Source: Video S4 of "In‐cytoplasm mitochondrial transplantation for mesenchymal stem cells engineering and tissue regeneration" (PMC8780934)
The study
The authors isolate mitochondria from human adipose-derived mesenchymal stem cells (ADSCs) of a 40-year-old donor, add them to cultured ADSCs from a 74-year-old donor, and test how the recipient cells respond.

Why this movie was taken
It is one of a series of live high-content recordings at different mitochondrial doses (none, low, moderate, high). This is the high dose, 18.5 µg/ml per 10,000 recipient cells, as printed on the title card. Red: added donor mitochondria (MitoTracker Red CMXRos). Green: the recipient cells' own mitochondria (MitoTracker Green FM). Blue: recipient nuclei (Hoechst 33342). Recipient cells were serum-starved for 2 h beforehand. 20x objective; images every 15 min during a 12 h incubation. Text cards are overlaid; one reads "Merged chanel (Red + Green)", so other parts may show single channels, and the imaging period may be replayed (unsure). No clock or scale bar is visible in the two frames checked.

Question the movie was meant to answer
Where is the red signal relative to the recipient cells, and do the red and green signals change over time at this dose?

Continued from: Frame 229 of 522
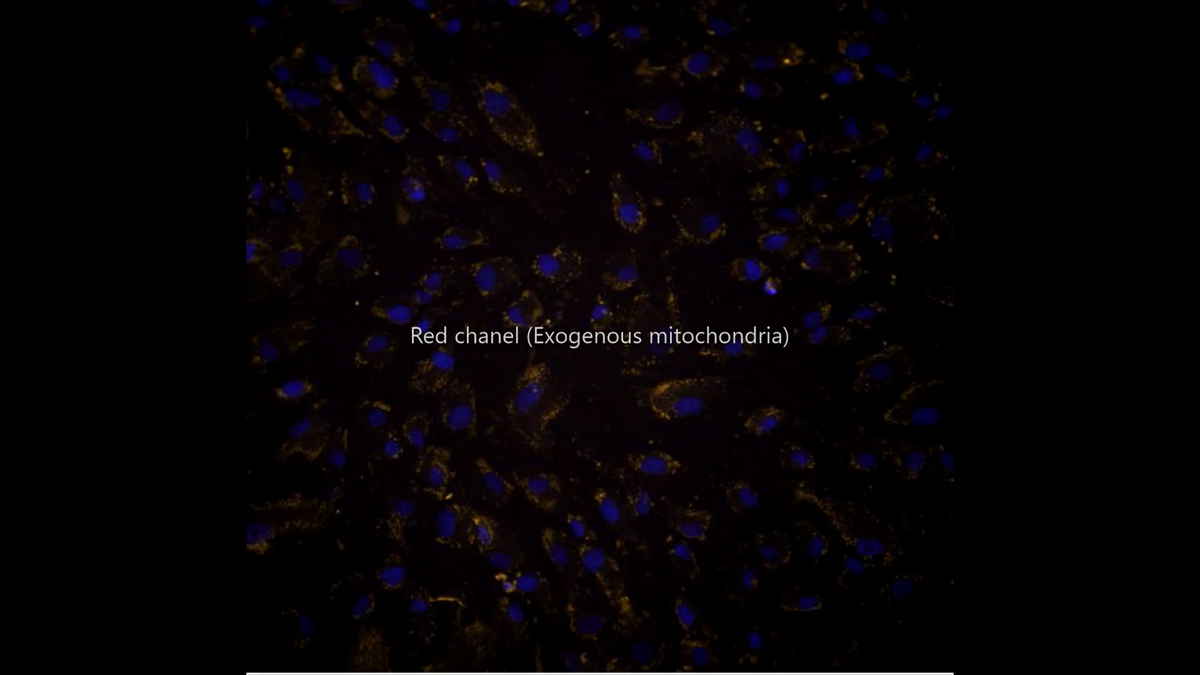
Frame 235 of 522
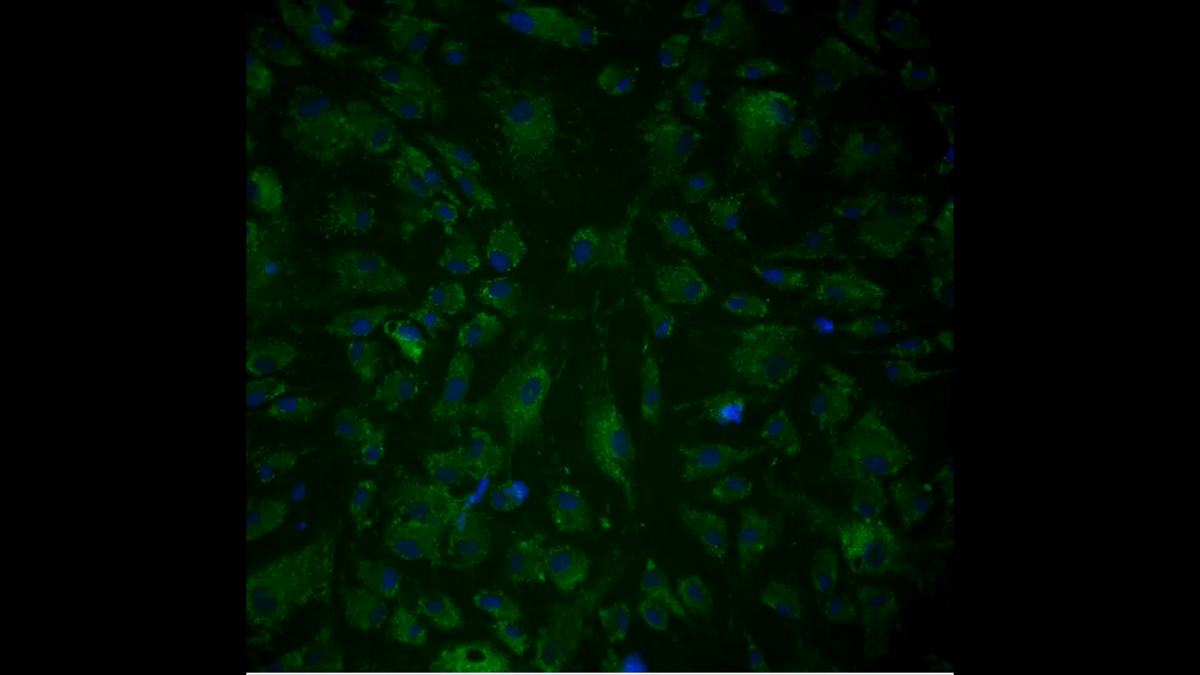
The old-donor stem cells did not change while the donor-channel view held still. The recording then cuts to the recipients' own mitochondria, shown by MitoTracker Green. The nuclei and condensed Hoechst clumps lie exactly where they lay in the first donor image, so the 12 h sequence is being replayed from its start and the jump is not a cell response.

Host signal fills much of the cytoplasm in nearly every cell, spares the nucleus and reaches into thin processes. Fine granules over a haze fit a widespread mitochondrial population blurred at 20x, although unbound dye or autofluorescence may add to the haze. At this same moment the donor label was only a faint haze over the same cell bodies and matched the host granules weakly, so little donor dye had yet reached, or settled on, the host network.

The rounded body that was strongest in donor label has no distinct counterpart here. It therefore began as donor-laden material with little host dye, not as a structure carrying both.

A few cells enclose dark, rounded gaps, probably vacuoles. As this is the start, the condensed nuclei may predate much of the exposure.

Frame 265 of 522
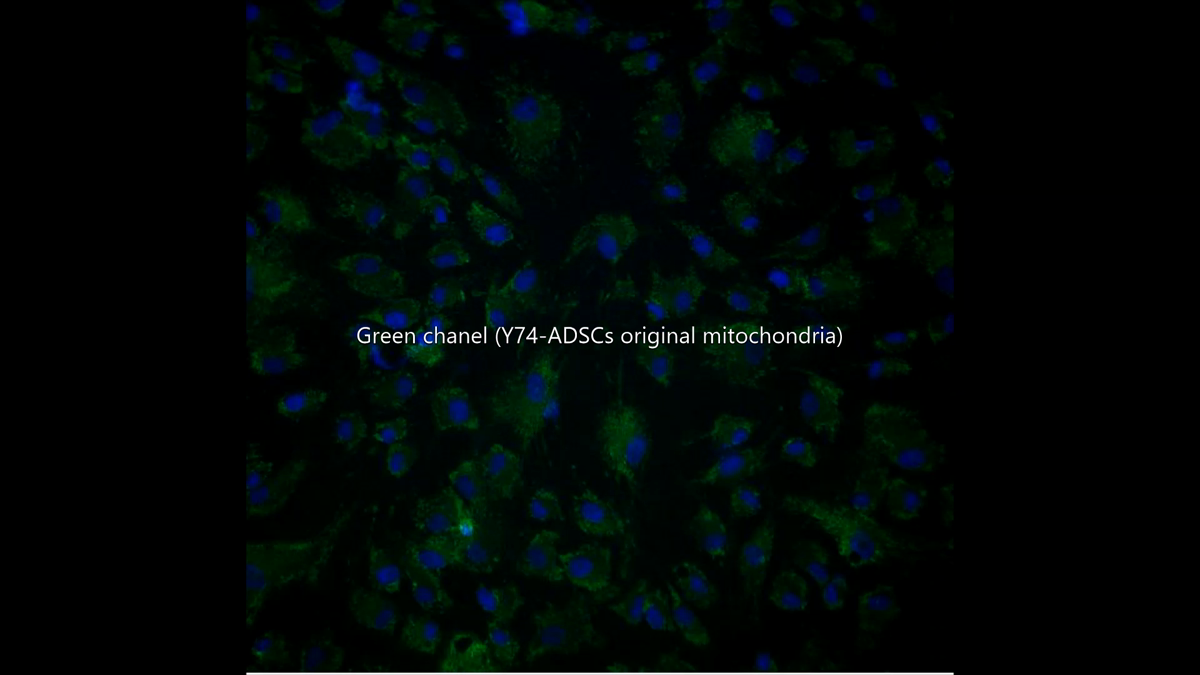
The old-donor cells' own mitochondria stay spread around the nucleus and through the cytoplasm while their MitoTracker Green signal fluctuates downward in nearly every cell. It dips, recovers almost fully and then dips further in the last image, with no matching fall in Hoechst. A change shared by so many cells and partly reversed within the interval is more likely to come from exposure or focus than from bleaching or loss of mitochondria, and it does not show lower activity. The diffuse background falls overall, so free dye may also be clearing.

The host network follows cell shape. In the large cell beside the one that receives the Hoechst fragment, a long tail shortens, the body broadens and the nucleus shifts to one edge, leaving most mitochondria on the other side, probably through cytoskeletal remodelling during migration.

The condensed Hoechst fragment again arrives beside the other large cell's nucleus, stays there and dims; this is the replay of the event in the donor view. It brings little host signal, so it was probably not a recipient freshly dead with stained mitochondria. Elsewhere, the rounded body that was donor-rich in the earlier view gains both Hoechst and host signal, so it is probably a dying cell or debris taking up dye. Most nuclei remain smooth and intact.

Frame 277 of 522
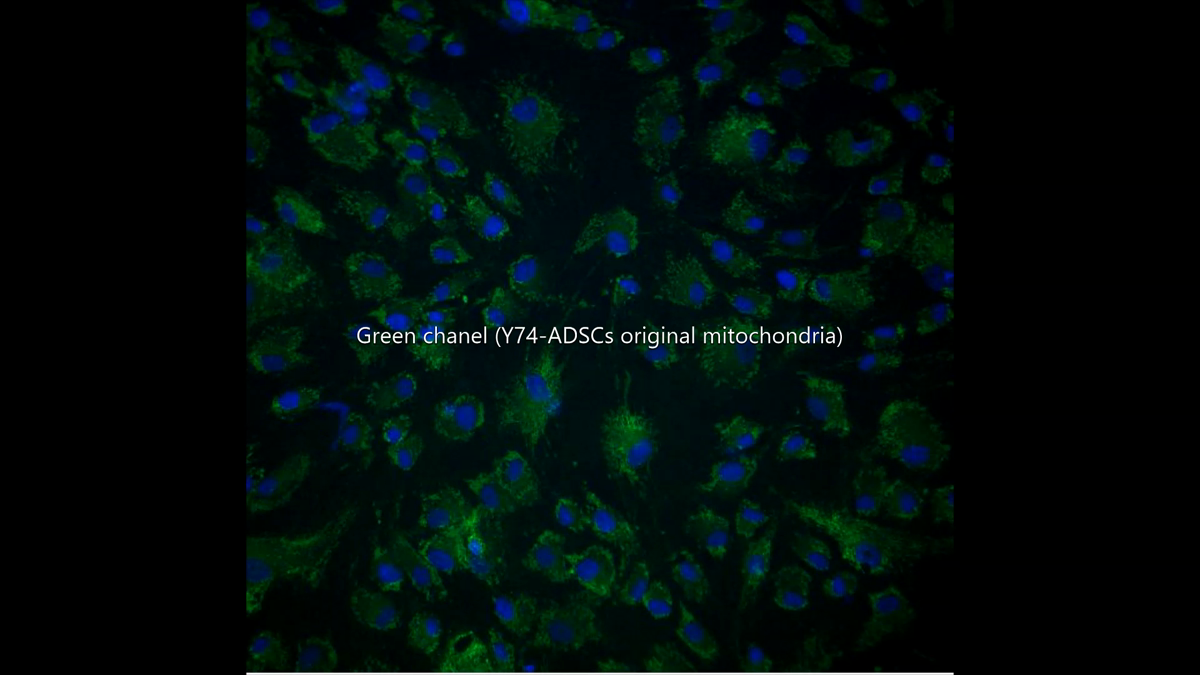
The old-donor cells' own mitochondria regain MitoTracker Green signal in nearly every cell, resolving into sharper granules around the nucleus and out to the cell edges. Such a fast, shared recovery rules out irreversible bleaching or dye loss as the main cause of the dip before it. A shift in focus or exposure is more likely than a rapid fall and regrowth of mitochondrial mass, although redistribution of dye remains possible.

The cell beside the large central one keeps retracting its tail, now a short, hooked process, while its mitochondria stay massed on the side of the nucleus facing that tail, consistent with continued cytoskeletal remodelling.

The Hoechst fragment at the central cell's nucleus breaks into fine specks, and similar specks appear beside the nucleus of a nearby rounded cell. Both cells may be engulfing and digesting nuclear debris, but adhesion to the surface could look the same. The compact Hoechst- and green-positive body persists, now against the nucleus of a spread cell, and most nuclei remain smooth.

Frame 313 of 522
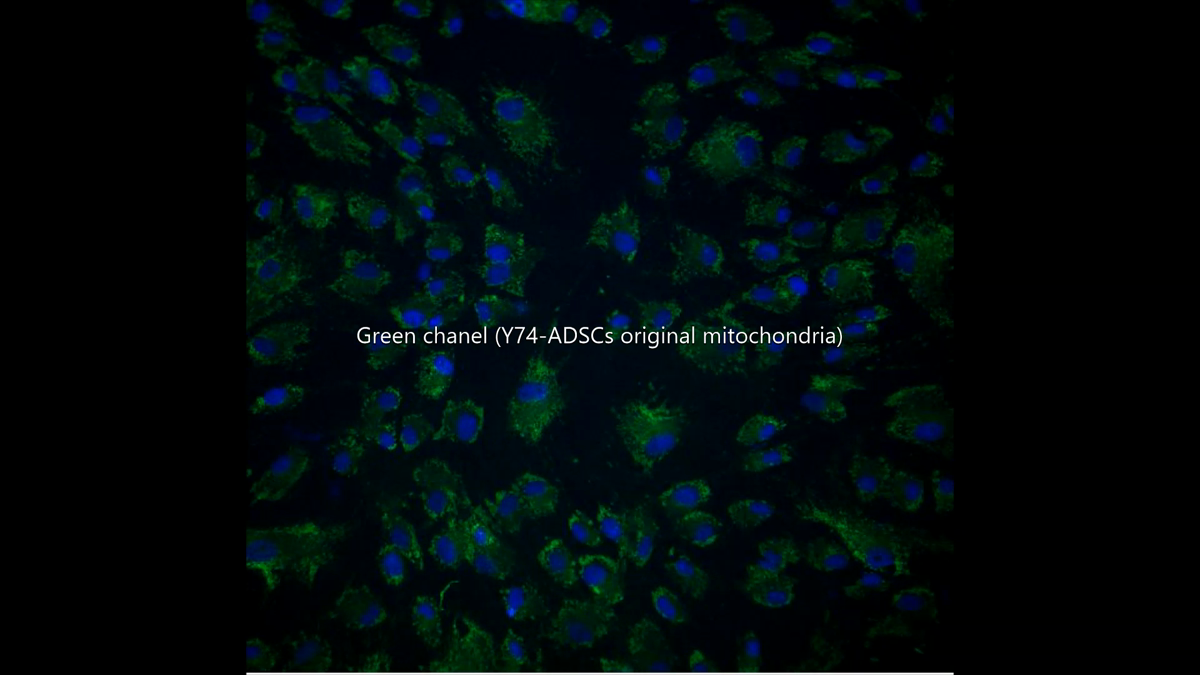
One old-donor stem cell divides in this interval, which shows that serum starvation, donor age and the high dose have not fully arrested the population. In the lower part of the field a spread recipient rounds up, its Hoechst signal condenses into a bar inside a full ring of host mitochondria, and in the next image two chromatin sets lie apart, each keeping a share of that ring. The step from rounding to separation takes about an hour if playback is even. The daughters then flatten with their nuclei side by side.

The other cells keep remodelling as they crawl. The cell beside the large central one draws in its hooked tail and spreads into a broad fan. Its mitochondria radiate into the fan while the nucleus stays at the opposite edge, which fits actin-driven spreading with mitochondria carried along microtubules. Two cells near the centre come to lie with their nuclei almost touching; they approach each other from apart, so this pair is migration, not division.

MitoTracker Green signal sharpens but does not clearly rise or fall, so host mitochondrial mass shows no clear change. The one-image Hoechst dip with raised background is the fluctuation already seen in the donor view.

The Hoechst specks by the central and rounded cells fade, as does a large irregular clump elsewhere. Digestion is possible, but detachment or dispersal would look alike.

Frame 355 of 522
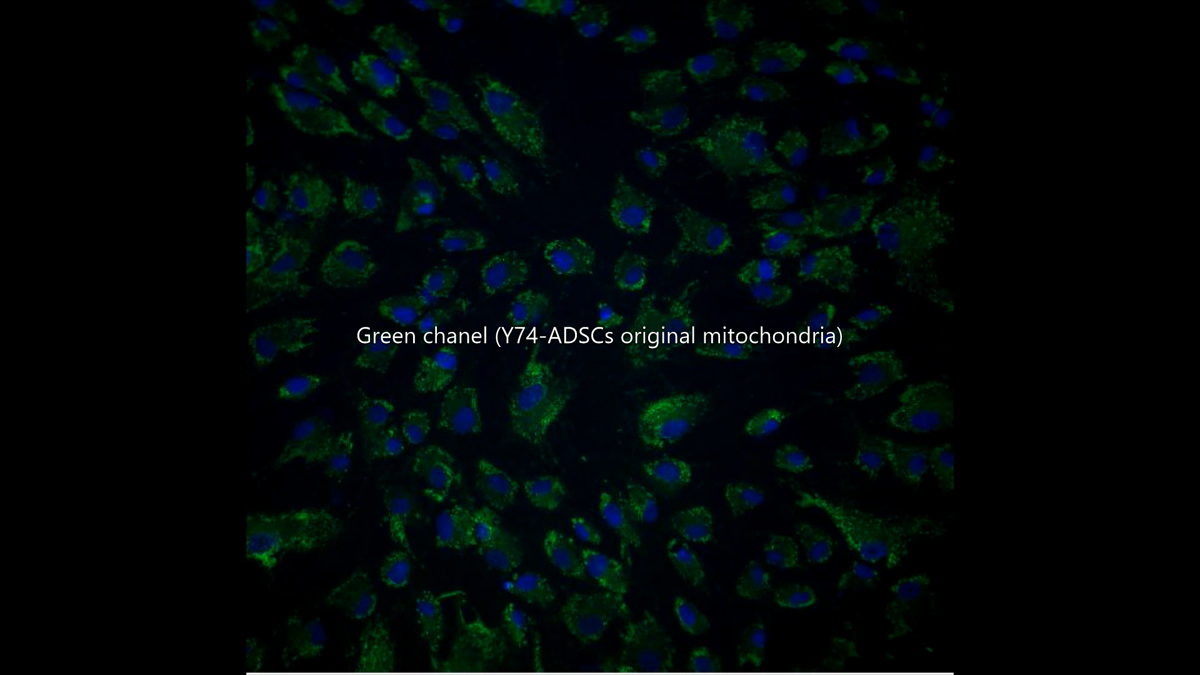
The old-donor stem cells keep polarising and crawling, and their own mitochondria reorganise with them. The fan-shaped cell first compacts, then stretches sideways, so its mitochondria change from a radiating spray to a dense arc over one side of the nucleus. It is the same cell, at the same moments, whose donor label formed an arc in the earlier view. Across the field about 95% of donor granules in cells lie on host granules at these times, against about 45% expected by chance. Donor label therefore follows the host network rather than sitting mainly in separate endosomes or lysosomes. Dye that has moved into host mitochondria, or donor organelles closely mixed with them, would both give this. The other large cell narrows and extends a process.

The two cells with nearly touching nuclei now move apart, as crawling neighbours do.

Near the centre, a small cell's nucleus contracts by roughly a quarter and brightens in Hoechst while its neighbour moves away. It stays whole, with host mitochondria gathered at one side, so compaction or early injury is possible but death is not shown. Host granules stand out against a darkening background with no clear change in mass.

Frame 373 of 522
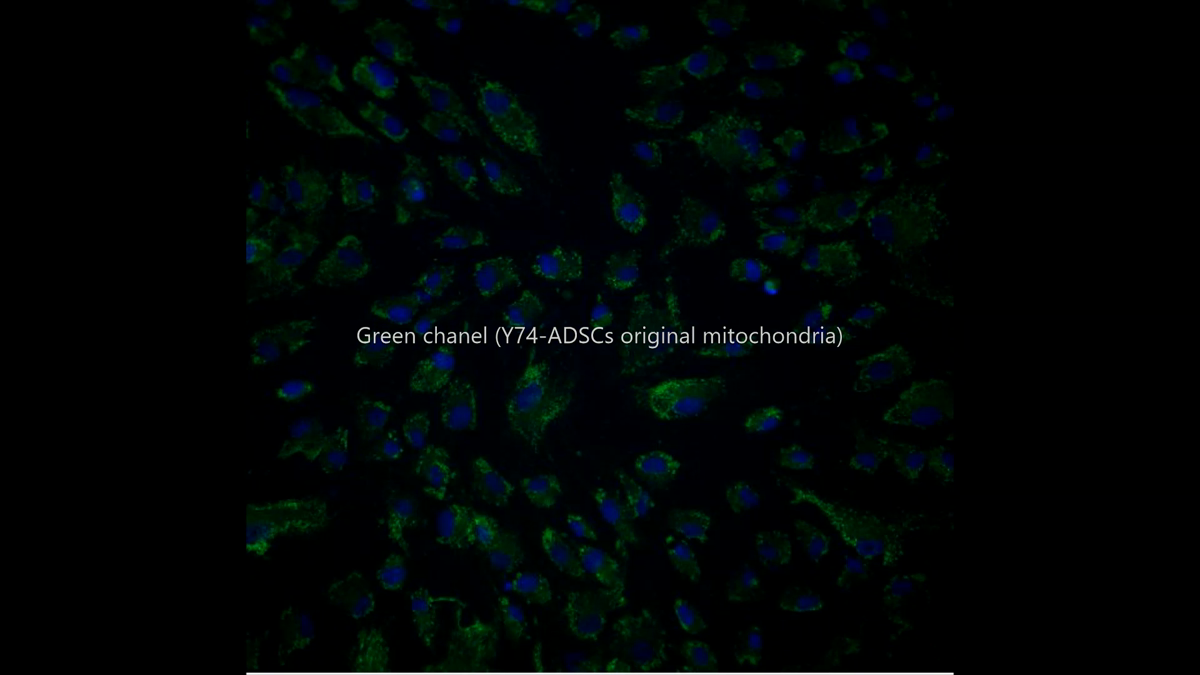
The old-donor stem cells keep crawling, and one recipient rounds up abruptly near the end. In a pair of touching cells, one cell's host granules first blur into a smooth haze, as if it were lifting off, and in the next image its broad nucleus has become a small, very bright Hoechst body with MitoTracker Green drawn tightly against one side. Such rapid compaction and loss of spread shape fits apoptosis. Rounding for mitosis could look similar at 20x, but the cell seen dividing earlier kept a broad ring of mitochondria around its chromatin, which this one lacks. A single event cannot be tied to the dose.

The small nucleus near the centre now looks smoother and more oval, with host granules still beside it, so temporary contraction is possible.

In the former fan-shaped cell, the nucleus advances and a leading edge stretches ahead, leaving most mitochondria behind and beside the nucleus, as expected for a polarised, migrating cell. Both host and Hoechst signals drop across the whole field in the last image, which then holds steady; the drop is probably a focus or exposure fluctuation like the earlier Hoechst dip, rather than mitochondrial loss.

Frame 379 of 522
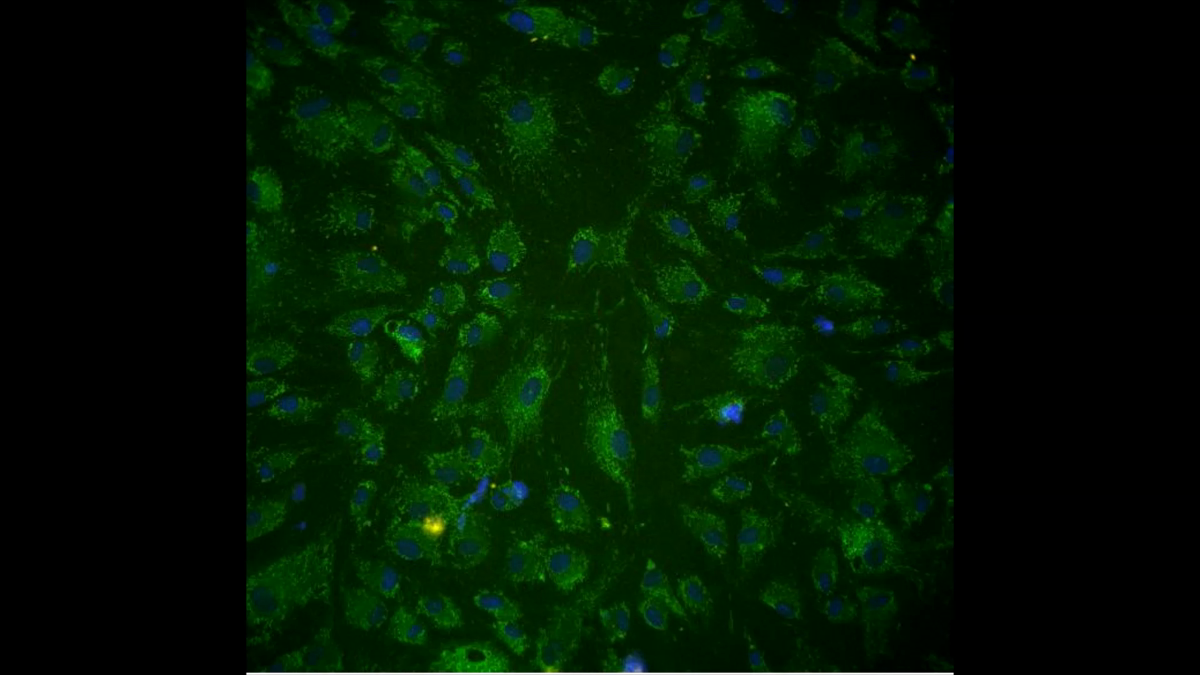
The old-donor stem cells do not change during the last stretch of the host view, and the recording then cuts back to the start of the 12 h sequence, now apparently with both MitoTracker channels merged. The return of the spread central cells and condensed Hoechst clumps marks a replay, not recovery of the culture.

Most recipients show almost purely host signal around their nuclei, so at this early time donor label is weak relative to the host network, although channel scaling could hide faint donor granules. The bright rounded body looks mixed here, but the host view of the same moment showed nothing distinct at its place. It is donor-laden material lying over host-stained cytoplasm, probably a dying-cell remnant or an organelle aggregate.

Compared with the end of the host view, the recipients look broader, with longer processes. Host signal covers about 30% of the field here against about 21% at the end, so the cells or their networks contract over 12 h. Recipients given no mitochondria shrink as much over the same time, about 34% to 24%, so serum starvation or imaging is a likelier cause than the dose.

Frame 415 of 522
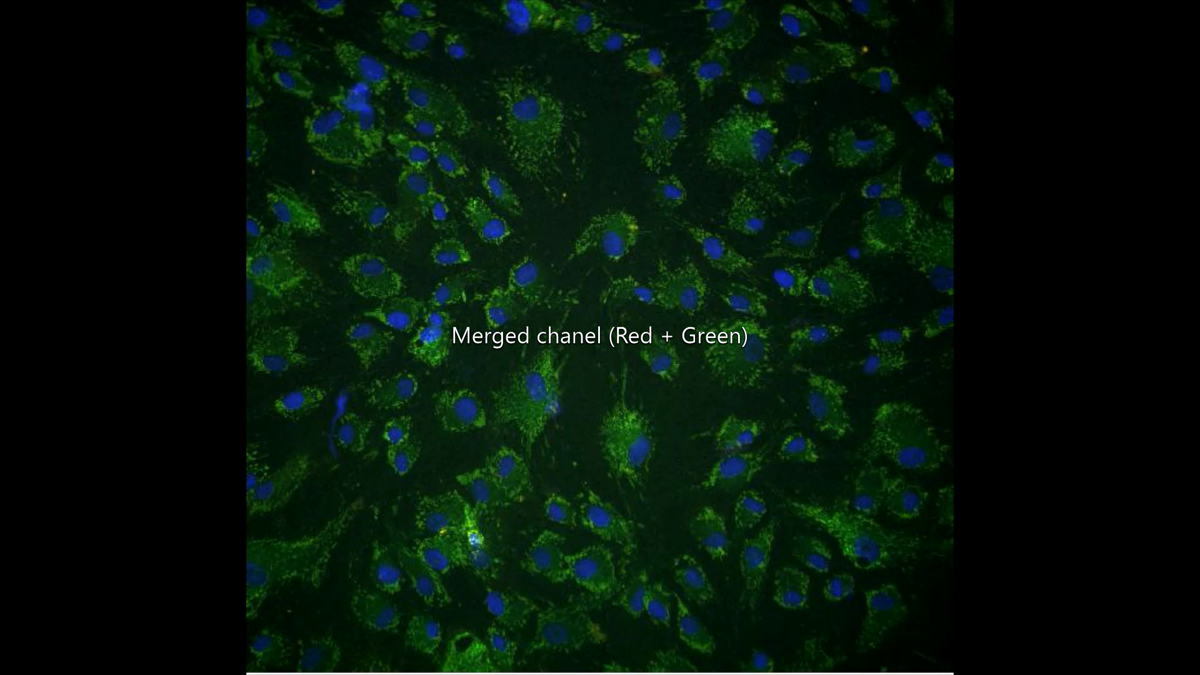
In the first images of the replayed incubation, the old-donor cells come to carry donor label on their host mitochondria: granules that showed almost only MitoTracker Green now look mixed in many cells. Donor contrast around nuclei nearly doubles while host contrast stays about level. The two patterns also become matched granule by granule, their correlation rising from about 0.3 to 0.8. This could be uptake followed by rapid mixing with host mitochondria, since isolated mitochondria can lie beside host ones within minutes in other cells [PMC4868981]. It also fits dye alone redistributing, as MitoTracker can reach recipient cells without mitochondria [PMC13030966]. Sharper focus may add to the early rise, but leakage of host fluorescence is unlikely, because recipients given no donor mitochondria show no such granules in the donor channel.

The rounded body steadily loses donor relative to host signal, shrinks, exposes a Hoechst core and settles against a spread cell's nucleus. It is the body seen in both single-channel views, and a dying cell or its remnant.

The Hoechst fragment reaches the central cell's nucleus already bearing donor label, then breaks into specks, so cellular debris could bring donor dye to a recipient without free organelle uptake. Other Hoechst clumps vanish while new ones appear elsewhere, so drift and detachment explain some losses better than digestion.

The neighbouring cell retracts its tail and rounds its body, massing its mitochondria beside the nucleus.

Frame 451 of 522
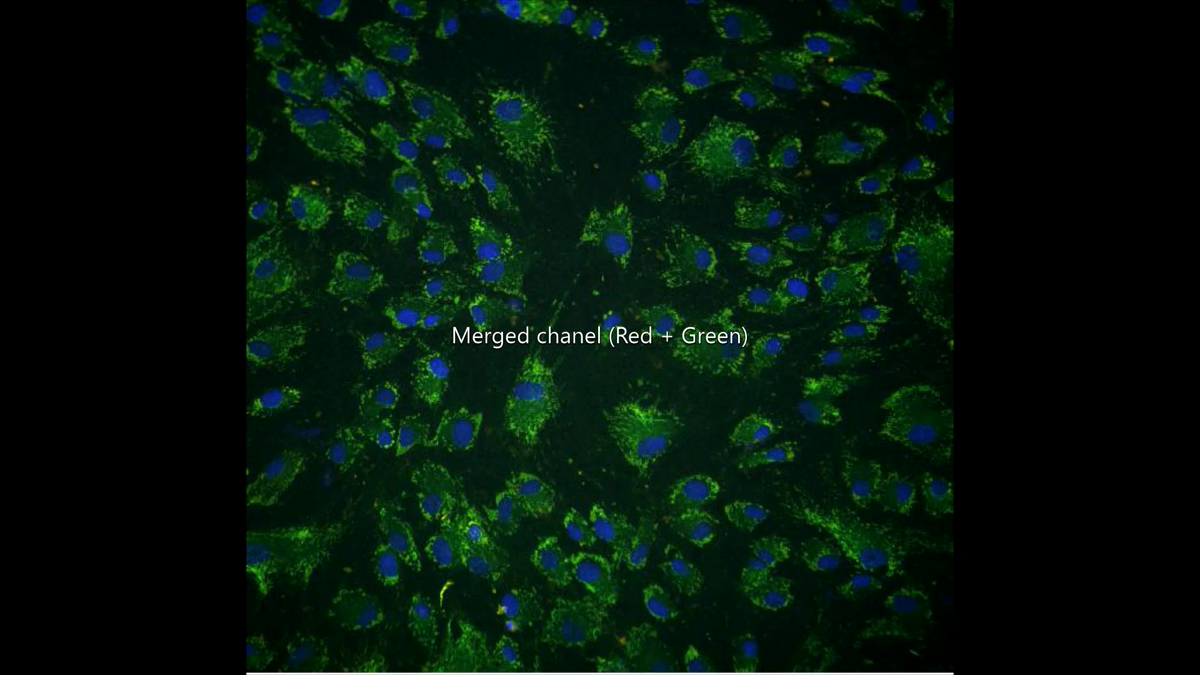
One old-donor stem cell divides. In the lower group a spread recipient rounds up, Hoechst condenses into a narrow bar, and in the next image two chromatin sets lie apart within the same ring of mitochondria, later becoming two daughters side by side. This is metaphase followed by separation, about an hour from rounding to two sets if playback is even, so the population is not fully arrested by serum starvation or donor age. Its mitochondria, carrying both labels, are shared between the daughters.

Host signal stays dominant in the merge, and donor label shows no clear further gain relative to it. Donor and host granules sharpen together and remain closely matched, so the early rise in donor label is levelling off. The brief Hoechst dip is the imaging fluctuation seen in the other channels.

A curved strand carrying both dyes appears abruptly across a nucleus, first with some Hoechst signal, then drifts free of any nucleus. It is therefore probably cellular debris, and not all dual label marks mitochondria taken up by a cell. Hoechst specks by the central cell fade again, and its neighbour spreads into a fan with mitochondria radiating from the nucleus.

